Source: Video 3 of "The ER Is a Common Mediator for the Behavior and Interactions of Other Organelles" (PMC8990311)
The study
The authors film fluorescently labelled organelles in living cells of intact Arabidopsis thaliana seedlings, in normal and stressed conditions, to see how plastids, mitochondria, peroxisomes and the endoplasmic reticulum are placed relative to each other over time.

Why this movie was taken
It belongs to the part on organelles with tubular shapes. It shows a hypocotyl cell of a triple transgenic line (SFR2mRFP-GPeroxi-Ymito). Red is the plastid outer envelope membrane, including thin plastid extensions; green is peroxisomes; yellow is mitochondria. Chlorophyll is normally false-coloured blue in this study, so plastid bodies look blue to magenta. The ER is not labelled. The text describes plastid extensions forming within 2 h of illumination after a night in the dark; a figure legend also cites this movie beside a high-light experiment, so whether this cell had high light is unsure. Single panel, confocal time lapse, 70 frames over about 140 s (about 2 s per frame). Scale bar 5 µm.

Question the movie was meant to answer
How do mitochondria and peroxisomes move and position themselves relative to plastid bodies, plastid extensions and each other, and for how long?

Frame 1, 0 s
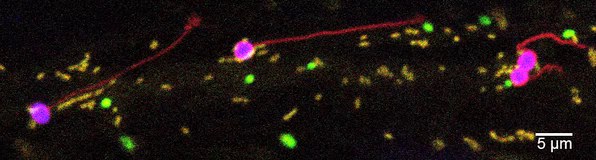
This hypocotyl cell keeps plastids, mitochondria and peroxisomes within reach of one another, which matters because they share metabolism: photorespiration, for example, passes intermediates through all three. In plant cells generally, myosin motors on actin and the moving ER carry these organelles about. Plastids can also extend stromules, thin stroma-filled tubules bounded by the envelope, which the SFR2-mRFP outer-envelope marker outlines here. The movie asks whether mitochondria and peroxisomes linger beside plastid bodies and stromules or merely pass them.

At the start, the plastids are already strongly extended. Two small chlorophyll-containing bodies, under 3 µm wide, each bear a stromule over 20 µm long, so most of their reach lies in the tubule. The nearly straight courses suggest tension or guidance along unlabelled cytoskeleton or ER; in Nicotiana leaf epidermis, stromules extend along microtubules and actin supplies anchor points (PMC5815851). One tip is swollen, possibly such an anchor. Two further bodies touch, either a dividing plastid or close neighbours, and carry shorter, bent stromules.

Mitochondria are mostly separate short rods or dots, but elongated ones lie alongside the base of one long stromule and others cluster against plastid bodies. Round peroxisomes sit near a stromule tip, beside a bent stromule and against the lower paired body, while others lie in open cytoplasm several micrometres from any plastid. One frame shows proximity only; persistence through later movement would be needed to suggest tethering.

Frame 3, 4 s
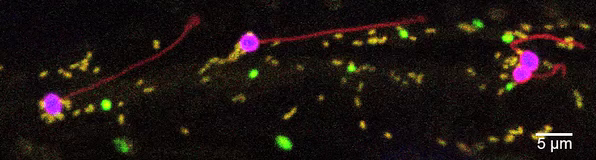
The plastids, mitochondria and peroxisomes are moving independently, which argues for track-based transport, probably myosin on actin, rather than bulk flow. The leftmost plastid body advances about 2 µm toward its stromule tip, faster in the first 2 s, while the swollen tip stays put. The tubule shortens without slackening, so the tip is probably anchored; tubule tension could be pulling the body, or the body could be carried by its surroundings. Mitochondria gather around this body as the elongated profile beside the stromule base disappears; whether it moved, contracted or divided cannot be resolved at 2 s sampling.

The peroxisome beside the long bent stromule runs past it at about 2 µm/s, so that was a passing encounter. The one near the second plastid's stromule tip pauses, then moves about 3 µm toward that body, while another farther inside the cell travels the opposite way. By contrast, the peroxisome against the lower paired body stays, consistent with but not proving tethering.

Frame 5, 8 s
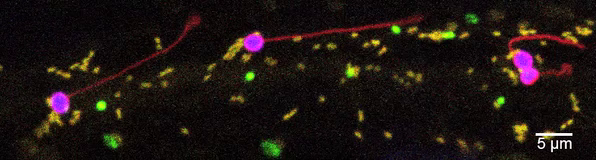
Peroxisomes and mitochondria are sharing a route here: the peroxisome that passed the bent stromule leaves its base and covers about 8 µm, accelerating from roughly 1.3 to 2.7 µm/s, while mitochondria string out and bunch ahead of it. Common actin strands probably carry both. By contrast, the peroxisome near the second plastid's stromule tip creeps only about 1 µm, drawing close to the tubule.

The peroxisome against the lower paired body breaks away by about 2.4 µm before 6 s, then stalls, so my hint of tethering there no longer holds. A mitochondrion remains beside it throughout, making these two the more durable partners so far.

The paired plastid bodies pivot together without separating, so they are joined or firmly adherent, as a dividing plastid would be. The leftmost body advances another 1 µm toward its still-fixed stromule tip, supporting anchorage; its mitochondria now trail behind, while others stay bundled against the second plastid.

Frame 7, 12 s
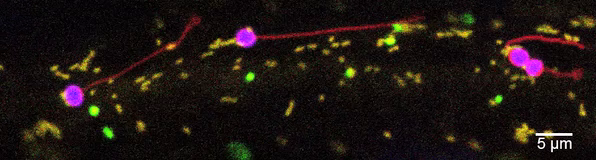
The two long stromules now change length in opposite directions while their tips hold nearly still, so motion of the plastid bodies is setting tubule length. The leftmost body advances another 2 µm, slightly faster in the second half, and its stromule shortens; the second body drifts about 1 µm away from its faint tip and its tubule lengthens. Anchored tips fit both, but tubule retraction cannot explain the second body, which probably experiences its own actin- or ER-linked pull.

One small mitochondrion rides against the rear of the leftmost body throughout, whereas the larger bundle falls away, so adhesion or co-transport is plausible only for the first. Near the second stromule's distal end, a peroxisome arriving at roughly 3–4 µm/s stops beside another, and mitochondria gather there; which peroxisome is which is ambiguous. This may be a shared stopping site.

The joined bodies keep pivoting, more slowly, and the peroxisome–mitochondrion pair below them stays together.

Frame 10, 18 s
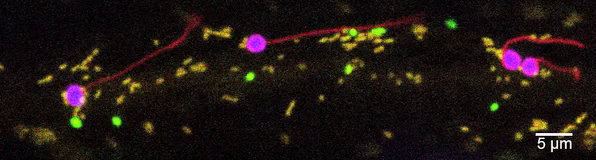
Peroxisomes and mitochondria near the second plastid's stromule now travel together toward its body, so my shared stopping site was only a brief pause. Between 14 and 18 s two peroxisomes shift several micrometres along the tubule; they nearly merge in projection at 16 s, so which leads is unclear. Mitochondria bunch around them, while peroxisomes a few micrometres away barely move, which favours local track-based transport, probably along actin parallel to the stromule, over bulk flow.

The second body reverses, moving about 1.5 µm toward its fixed tip and shortening the tubule. Most of its trailing mitochondrial bundle detaches, but one small profile stays against it. The leftmost body stalls; a peroxisome moves beneath it by 16 s and stops, with mitochondria filling the gap, a new three-organelle grouping.

The peroxisome below the joined bodies has lost its adjacent mitochondrion by 18 s, ending that pairing. The bodies pivot further but remain joined.

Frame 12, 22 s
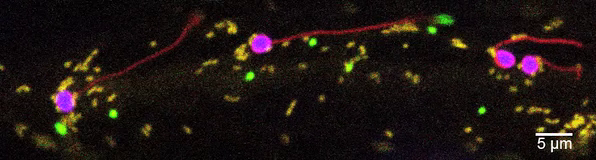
The leftmost plastid, its mitochondria and the peroxisome beneath now move as a unit, the best sign of physical linkage so far. After holding still until 20 s, plastid body and peroxisome shift about 1.7 µm together, away from the stromule's fixed tip, while a neighbouring peroxisome moves the opposite way. Bulk flow cannot easily explain this; tethering or a shared track could. A mitochondrial bundle reaches this stromule's base at 20 s and mostly clears by 22 s, probably passing around the body.

Along the second stromule, the two travelling peroxisomes part: one continues toward the body, accelerating to over 2 µm/s, and the other runs toward the tip and beyond. Mitochondria also divide between both ends. Nearby actin tracks of opposite polarity would allow this, so the stromule does not impose one direction.

The paired plastid bodies draw apart, opening a gap, so my "firmly adherent" reading weakens; a thin, unresolved isthmus remains possible.

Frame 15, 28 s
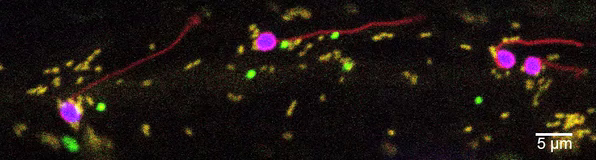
The second plastid's stromule now lies along a busy route toward its body, with stop-and-go transport most likely on neighbouring actin. One peroxisome covers nearly 4 µm in uneven steps and reaches the stromule base, where mitochondria collect. The peroxisome near the tip follows, creeping at about 1 µm/s until 26 s, then apparently covering nearly 10 µm in 2 s, a speed suggesting myosin-driven streaming. Another leaves past the tip, so opposite directions persist. Two peroxisomes just below barely move, again arguing against bulk flow.

The leftmost body swings sideways about its fixed stromule tip with little net change in tubule length. The peroxisome beneath follows, but their spacing changes and most intervening mitochondria separate, so my "unit" was a loose association rather than a rigid one. Mitochondria and a second peroxisome close in on its other side.

The paired bodies stay apart with no visible bridge. Mitochondria remain at the bent stromule's base, a more durable contact consistent with tethering.

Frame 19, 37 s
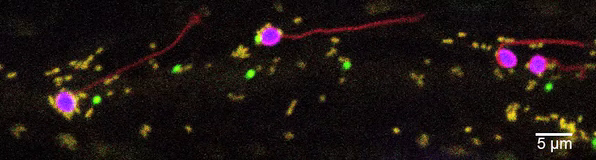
The second plastid body is now both a thoroughfare and a stopping place. Two peroxisomes meet at its stromule base by 30 s and pass beneath it. By 32 s one is lodged on the far side, where it stays against the body to 37 s; the other runs on at about 2 µm/s, leaving a mitochondrial cluster behind. The projected overlap hides which one stopped. Capture at the plastid surface or unloading from actin could explain the pause, but 5 s is too short to establish a tether.

Mitochondria form a partial collar around the leftmost body and ride with it as it swings about 1.4 µm around its fixed stromule tip, tubule length unchanged. One flanking peroxisome drifts out of focus, while the other keeps pace about 4 µm away, more suggestive of shared cytoplasmic motion than contact.

A third peroxisome speeds up, then slows below the separated pair. Mitochondria persist along the bent stromule but rearrange, so that contact looks more like a regularly used site than fixed partners.

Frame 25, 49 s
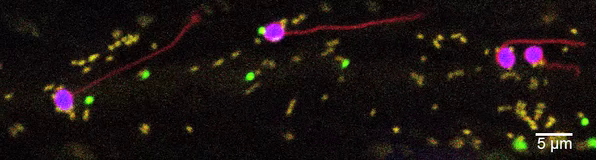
The second plastid and its lodged peroxisome now behave as partners: since 32 s the peroxisome has stayed against the body, and it follows as the body drifts about 0.8 µm, sliding slightly around its surface. A peroxisome parked about 6 µm away does not share the drift, so general flow cannot easily explain it. Contact lasting some 17 s through movement favours tethering, though confinement in a local pocket of cytoplasm or unlabelled ER remains possible.

The leftmost plastid loses most of its mitochondrial collar between 43 and 45 s, as mitochondria gather on its far side and stream off, so the collar was mainly temporary. Its peroxisome neighbour edges to within about 3.5 µm, and another approaches unevenly.

Below the separated pair, a peroxisome travelling at about 1.2 µm/s meets a mitochondrion at 43 s, then slows to about 0.2 µm/s with it alongside; whether contact causes the braking is unknown. A larger peroxisome enters and runs the opposite way, peaking near 1.6 µm/s, as expected for separate actin tracks.

The right-hand paired body swings past its neighbour at nearly constant spacing, so an unseen link remains possible. Mitochondria stay beneath it, but largely leave the bent stromule's base.

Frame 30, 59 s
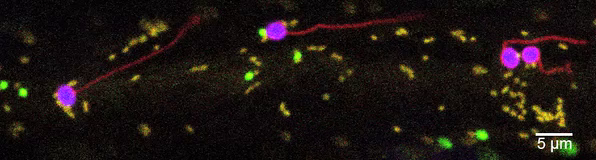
The same plastid surface can be a passing point or a stopping place. Two peroxisomes move along the leftmost stromule's base, one creeping and the other at about 1 µm/s; both reach the body by about 57 s. By 59 s two peroxisomes, presumably the same pair, lie beyond it, implying at least 3 µm/s. The neighbour's long approach was therefore transit, not capture, and the burst suggests renewed engagement with actin–myosin. The second plastid keeps its lodged peroxisome, now for about 27 s, and a mitochondrion lies against both by 59 s.

A peroxisome parked since about 4 s in the cytoplasm below the second stromule re-enters transport, covering nearly 7 µm in uneven steps. Since peroxisomes can park for tens of seconds without a plastid, dwell time alone cannot show tethering; following the plastid's drift is the stronger evidence.

The paired bodies close from about 3.8 to 2.8 µm between centres while their stromules become more wavy or kinked, so tubules can slacken as well as shorten. An elastic link or shared cytoplasmic motion could draw them together. Below them, mitochondria split into an arc and a compact cluster, then loosen into chains of separate profiles, probably following unlabelled actin or ER.

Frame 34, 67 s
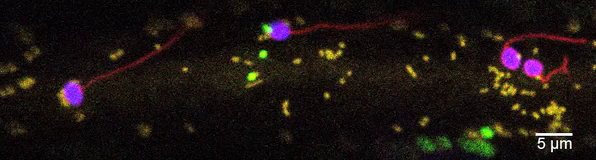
Some contacts now outlast the motion of the plastids, while most organelles still pass by. The second plastid drifts about 0.4 µm with its peroxisome still attached, now for some 35 s, and a mitochondrion stays tucked against both.

A small mitochondrion now lies on the leftmost stromule, but it did not arrive there: it has stood almost still since 0 s, about 1.5 µm from the tubule at first, and the tubule swung onto it as the plastid body moved. A moving stromule can thus bring about contact with a parked mitochondrion, so this meeting is not evidence of docking. The rest of the body's collar streams off by 65 s, leaving a few profiles at its rear, and blurred mitochondria reach the stromule's swollen tip by 67 s.

The right-hand paired body swings down about 1.6 µm after 61 s, its bent stromule kinking more sharply. Mitochondria at its base ride along, and another stays on the neighbour's inner face. The pair's spacing grows to about 3.3 µm with no visible bridge, so any link is compliant.

Below the second plastid, one peroxisome moves in stop-and-go steps, about 1 µm/s at most, toward another that barely moves beside an elongated mitochondrion. Uneven myosin-driven transport probably explains the difference.

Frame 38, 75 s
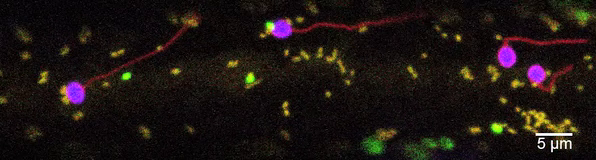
One peroxisome switches from stop-and-go to fast transport, while others stay parked. The peroxisome nearing the stationary one turns past it and heads for the leftmost stromule's region, covering about 3.5 µm, slowing, then reaching nearly 5 µm/s after 73 s, probably through sustained myosin–actin engagement. A mitochondrion beside it at 73 s is left behind. The stationary peroxisome keeps its elongated mitochondrion.

Durable contacts hold: the second plastid retains its peroxisome, now for about 43 s, with a mitochondrion still at its flank. One mitochondrion remains on the leftmost stromule, and others persist at that plastid's rear and at the tubule's swollen tip. Both plastids barely move, so this tests tethering less severely than before.

The paired bodies steadily separate, from about 3.3 to 4.7 µm between centres, making a short elastic link less likely. A mitochondrion follows the right-hand body at its stromule base, while the one on its partner's inner face slides round toward that plastid's stromule base by 73 s and is gone by 75 s. Below, the upper mitochondrial cluster disperses, while the lower one opens into a ring by 73 s and then an elongated mesh, probably rearranging on unlabelled actin or ER; fusion cannot be resolved.

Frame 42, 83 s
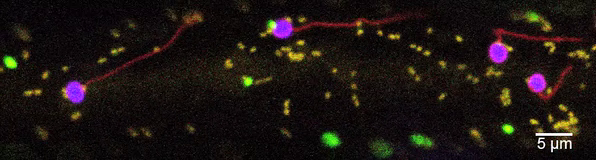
The formerly paired plastids now behave as independent neighbours: their centres separate from about 4.8 to 6.8 µm without a visible bridge, further weakening the dividing-plastid idea. The right-hand body drops about 1.2 µm, mostly after 79 s, while its stromule tip barely moves; the far arm lengthens and straightens into a V, as expected for a held tip and a pulled body. An elongated mitochondrion contacts its partner's inner face at 77 s, then slides toward that plastid's stromule base, so mitochondria can travel along a plastid surface without parking.

The fast peroxisome passes the leftmost plastid at roughly 5 µm/s, slows to about 2.5 µm/s and leaves without pausing. By contrast, the second plastid retains its peroxisome, now for about 51 s, and the leftmost stromule keeps its mitochondrion with only slight drift; the parked peroxisome's elongated mitochondrion swings to an end-on position.

The mitochondrial mesh breaks into clusters and strings, so it was mostly a loose gathering rather than a stable fused network.

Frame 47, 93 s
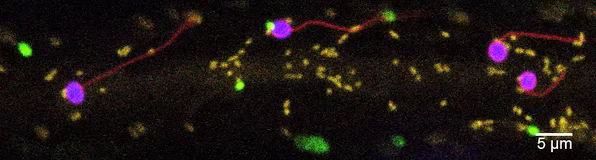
Mitochondria now use stromules both as paths and as resting places. A chain lies on the straight stromule of the upper formerly paired plastid by 87 s, then runs toward its base, accelerating from about 1 to 1.6 µm/s, while a small mitochondrion stays near the tip. A peroxisome passes close to this stromule's base in the same direction by 89 s; presumably the same one lies on the outer half of the second plastid's stromule by 93 s, implying about 3.4 µm/s. Actin running near both tubules could carry organelles from one plastid's neighbourhood to the next.

On the bent stromule, mitochondria align with the far arm by 89 s, then bunch near its tip. That tip drifts about 1.3 µm along with the plastid body, and the V relaxes into a curve, so its anchorage is movable rather than fixed. The two bodies close again, from about 6.8 to 5.8 µm.

The parked peroxisome loses its elongated mitochondrion after 83 s and begins to creep. The second plastid keeps its peroxisome, now for about 61 s, as its stromule buckles. The leftmost stromule's mitochondrion slides nearly 1 µm toward the plastid body while staying on the tubule, and others remain at the tubule's tip.

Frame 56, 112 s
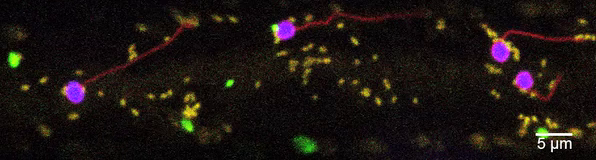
A formerly parked peroxisome re-enters transport, and mitochondria gather against it as it goes. It creeps at about 0.2 µm/s until 101 s, then covers about 7.5 µm, with a burst near 1.5 µm/s at 104–106 s between slower steps of 0.4–0.7 µm/s. Mitochondria bunch at its rear by 110 s and are still in contact at 112 s. A shared actin route would explain this, though linkage is possible.

The smaller peroxisome that reached the second stromule touches its buckled middle at 95 s, leaves at about 3 µm/s, lingers below that plastid at 97–99 s, then moves off at up to 1.4 µm/s before slowing: contact with a tubule and a plastid without capture. Meanwhile the lodged peroxisome follows a 0.6 µm drift, now about 80 s into contact, so retention is selective and may need a tether or an ER pocket.

The leftmost stromule's mitochondrion moves about 2.3 µm tipward along the tubule between 93 and 97 s, then holds, so the contact is slidable. A larger mitochondrion reaches the tubule by 110 s, and those at its tip persist. Others pause on the second stromule at 101–110 s, then mostly disperse. The lower bent stromule sharpens again into a V, so its relaxation was reversible.

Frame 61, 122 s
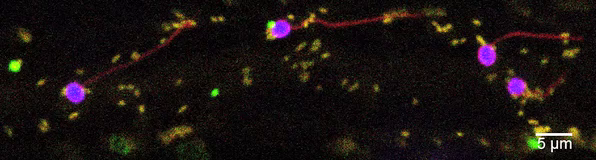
Mitochondria now move between and along the formerly paired plastids. A string against the upper body enters the gap by 116 s, and mitochondria touch the lower body from 118 s, probably a transfer, although 2 s sampling leaves identities uncertain. Others pass from the bent stromule's far arm around its elbow by 116 s and then bunch near its base, making this again a collecting site. The bodies drift about 2 and 1.4 µm and their stromules straighten; the upper tip follows, suggesting a movable hold.

The peroxisome with mitochondria at its rear outruns them by 118 s, covering about 9 µm at roughly 1 µm/s as it leaves focus. Shared routing thus fits better than firm linkage. A deeper peroxisome creeps until 118 s, then apparently runs at about 3 µm/s, again suggesting intermittent motor engagement.

The second plastid still carries its peroxisome through a 0.7 µm drift, after about 90 s, strengthening the tethering case. A mitochondrion holds midway along the leftmost stromule from 116 s.

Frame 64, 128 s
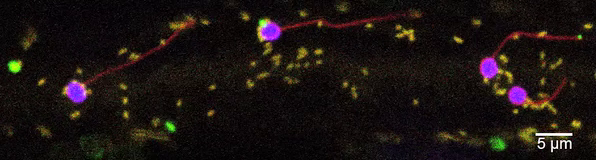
Mitochondria now round the surface of the upper formerly paired plastid and enter the gap to its partner. They crowd its stromule base at 124 s, appear on its inner side by 126 s, and form broken arcs nearly spanning the two bodies by 128 s. This makes the plastid surface a likely corridor between neighbours, perhaps on unlabelled actin or ER, though identities and transfer remain uncertain. Both bodies shift over 1 µm the same way while the upper stromule's tip holds and its bend steepens, again as if pulled. A small peroxisome appears at that tip by 126 s and stays for 2 s, too brief to imply tethering.

The second plastid carries its peroxisome through a 1.5 µm drift, its largest recent test, after about 96 s of contact; its stromule straightens toward a held tip. The small peroxisome that earlier passed below this plastid ends its slow creep, runs at about 1.9 µm/s by 124 s, then brakes to 0.8 µm/s while approaching mitochondria, without proof that they cause it. The leftmost stromule keeps its midway mitochondrion, a smaller one farther out, and those at its tip.

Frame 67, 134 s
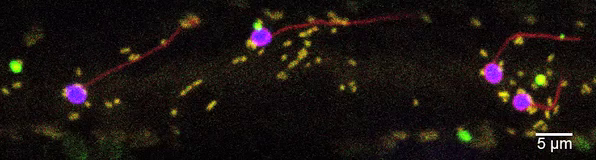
Two fresh peroxisomes pass through the neighbourhood of the lower bent stromule, showing again that touching a tubule need not capture an organelle. By size, the larger one touches or overlaps the stromule tip at 132 s, then continues inward at about 2 µm/s, slightly faster than on its approach. The smaller runs about 4 µm to a mitochondrial cluster below the elbow and is out of view by 134 s. By contrast, the small peroxisome at the upper stromule's tip creeps about 2.4 µm along the tubule, which suggests sliding contact or a slow parallel track.

The lower body moves about 1 µm as its stromule sharpens into an elbow. Mitochondria lining its base break into separate profiles, and the arcs between the bodies thin, so that corridor was short-lived.

The second plastid drifts about 1.5 µm; its peroxisome follows roughly half as far, sliding around the surface after about 102 s of contact. This favours a mobile tether. Mitochondria also gather along its stromule by 134 s, probably moving baseward from the tip region.

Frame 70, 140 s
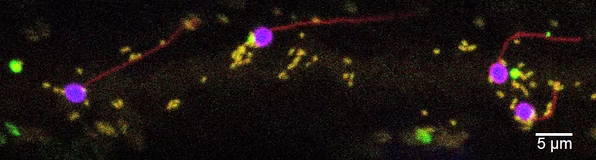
The second plastid and its lodged peroxisome now show that contact can persist while its position changes. The peroxisome slides about 2 µm around the nearly stationary body, mostly by 136 s, after roughly 108 s of contact, so a mobile tether fits better than a fixed one. Mitochondria bunch beside it and stay, as expected if earlier baseward traffic unloads there; a shared actin or ER pull could draw both.

The larger peroxisome pauses among mitochondria between the separated plastids, then accelerates to about 1.4 µm/s and reaches the upper body at 140 s, too late to distinguish capture from passage. The small peroxisome creeps another 2 µm along that plastid's stromule, still in contact, favouring sliding.

The lower stromule's tip shifts about 1 µm after 138 s, with mitochondria along its far arm and tip, again indicating movable anchorage. The leftmost plastid still has mitochondria at its rear, on its stromule and at the swollen tip, where one or more have been present for over a minute. Peroxisome encounters are thus mostly passing, whereas mitochondrial occupancy at some sites is long, although that plastid has barely moved since about 71 s.

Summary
The cell carries mitochondria and peroxisomes past slower plastids, probably by myosin on unlabelled actin and by the moving ER. Neighbouring organelles move in opposite directions, pause or reach several µm/s, which argues against bulk flow alone. All four plastids already bear stromules at 0 s, so the movie does not show them first forming. The leftmost body covers about 5 µm toward its nearly fixed stromule tip by 12–20 s, shortening the tubule from about 24 to 18 µm, swings back by 28 s, edges forward again until about 71 s, then hardly moves. The second stromule both lengthens and shortens, and later buckles and straightens. The touching pair separates from about 20 s, closes to 2.8 µm between centres by 59 s, then moves apart to as much as 6.8 µm, with the lower stromule repeatedly kinking and relaxing. Most peroxisomes pass plastids, but one lodges against the second plastid by 32 s and stays to 140 s, sliding around its surface as the body drifts. Mitochondria collar plastids, string along stromules and gather between bodies, often briefly, but some occupy the leftmost plastid's rear, stromule and stromule tip for over a minute.

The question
The movie answers partly. Positions and contact times are followed, but attachment is not shown. Most peroxisomes pass plastids and stromules within seconds; one runs past the upper paired plastid's stromule, touches the second stromule and passes beneath that plastid between 85 and 101 s without being held. The exception stays at the second plastid for about 108 s and follows drifts of up to 1.5 µm, which favours tethering. Dwell time alone would not: one peroxisome parked for about 85 s and another for about 45 s in cytoplasm away from plastids. In the authors' unstressed cell (Supplementary Movie 1), the longest stay within 0.5 µm of one well-isolated plastid was about 10 s, but that is a single plastid. Mitochondrial contacts range from seconds to over a minute. Peroxisome–mitochondrion pairings mostly dissolve, although a mitochondrion is often tucked beside the lodged peroxisome from 59 s. Two-second sampling, projected overlap and no ER or actin label limit the answer, and one cell of uncertain light history cannot test effects of light.

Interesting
1. Stromule length follows body movement. The leftmost tip stays nearly fixed while its body advances, whereas the lower bent stromule's tip drifts, so tips may have holds of differing strength. Actin anchor points with microtubule guidance (PMC5815851) or ER contacts (PMC10726010) could supply them. Moderately sure; image cytoskeleton and ER together, sever the tubule by laser and look for recoil, and compare latrunculin with a microtubule inhibitor.

2. The long-staying peroxisome sits largely on the side of the second plastid away from its stromule, and slides by 140 s. A mobile tether could explain this; so could an ER pocket around the plastid, since the authors describe peroxisomes and mitochondria in separate ER pockets in Supplementary Movie 6. Contact is fairly sure, tethering moderate, site preference a guess. Optical tweezers found chloroplast-associated peroxisomes harder to trap and move (reviewed in PMC4809892); the same test here with labelled ER would separate the two.

3. A stromule can come to a mitochondrion. One small mitochondrion stands nearly still from 0 s, about 1.5 µm from the leftmost stromule; the tubule swings onto it by about 61–67 s, and afterwards it slides along the tubule in both directions. The meeting is sure; whether a link then forms is a guess. Moving the tubule with a trap and seeing whether the mitochondrion follows would test it.

4. The paired plastids start in contact and end well apart, each with its own stromule. They could be daughters after division or unrelated neighbours. Separation is sure, origin unknown. Longer imaging with FtsZ, and photobleaching a stromal marker to test continuity, would distinguish these.

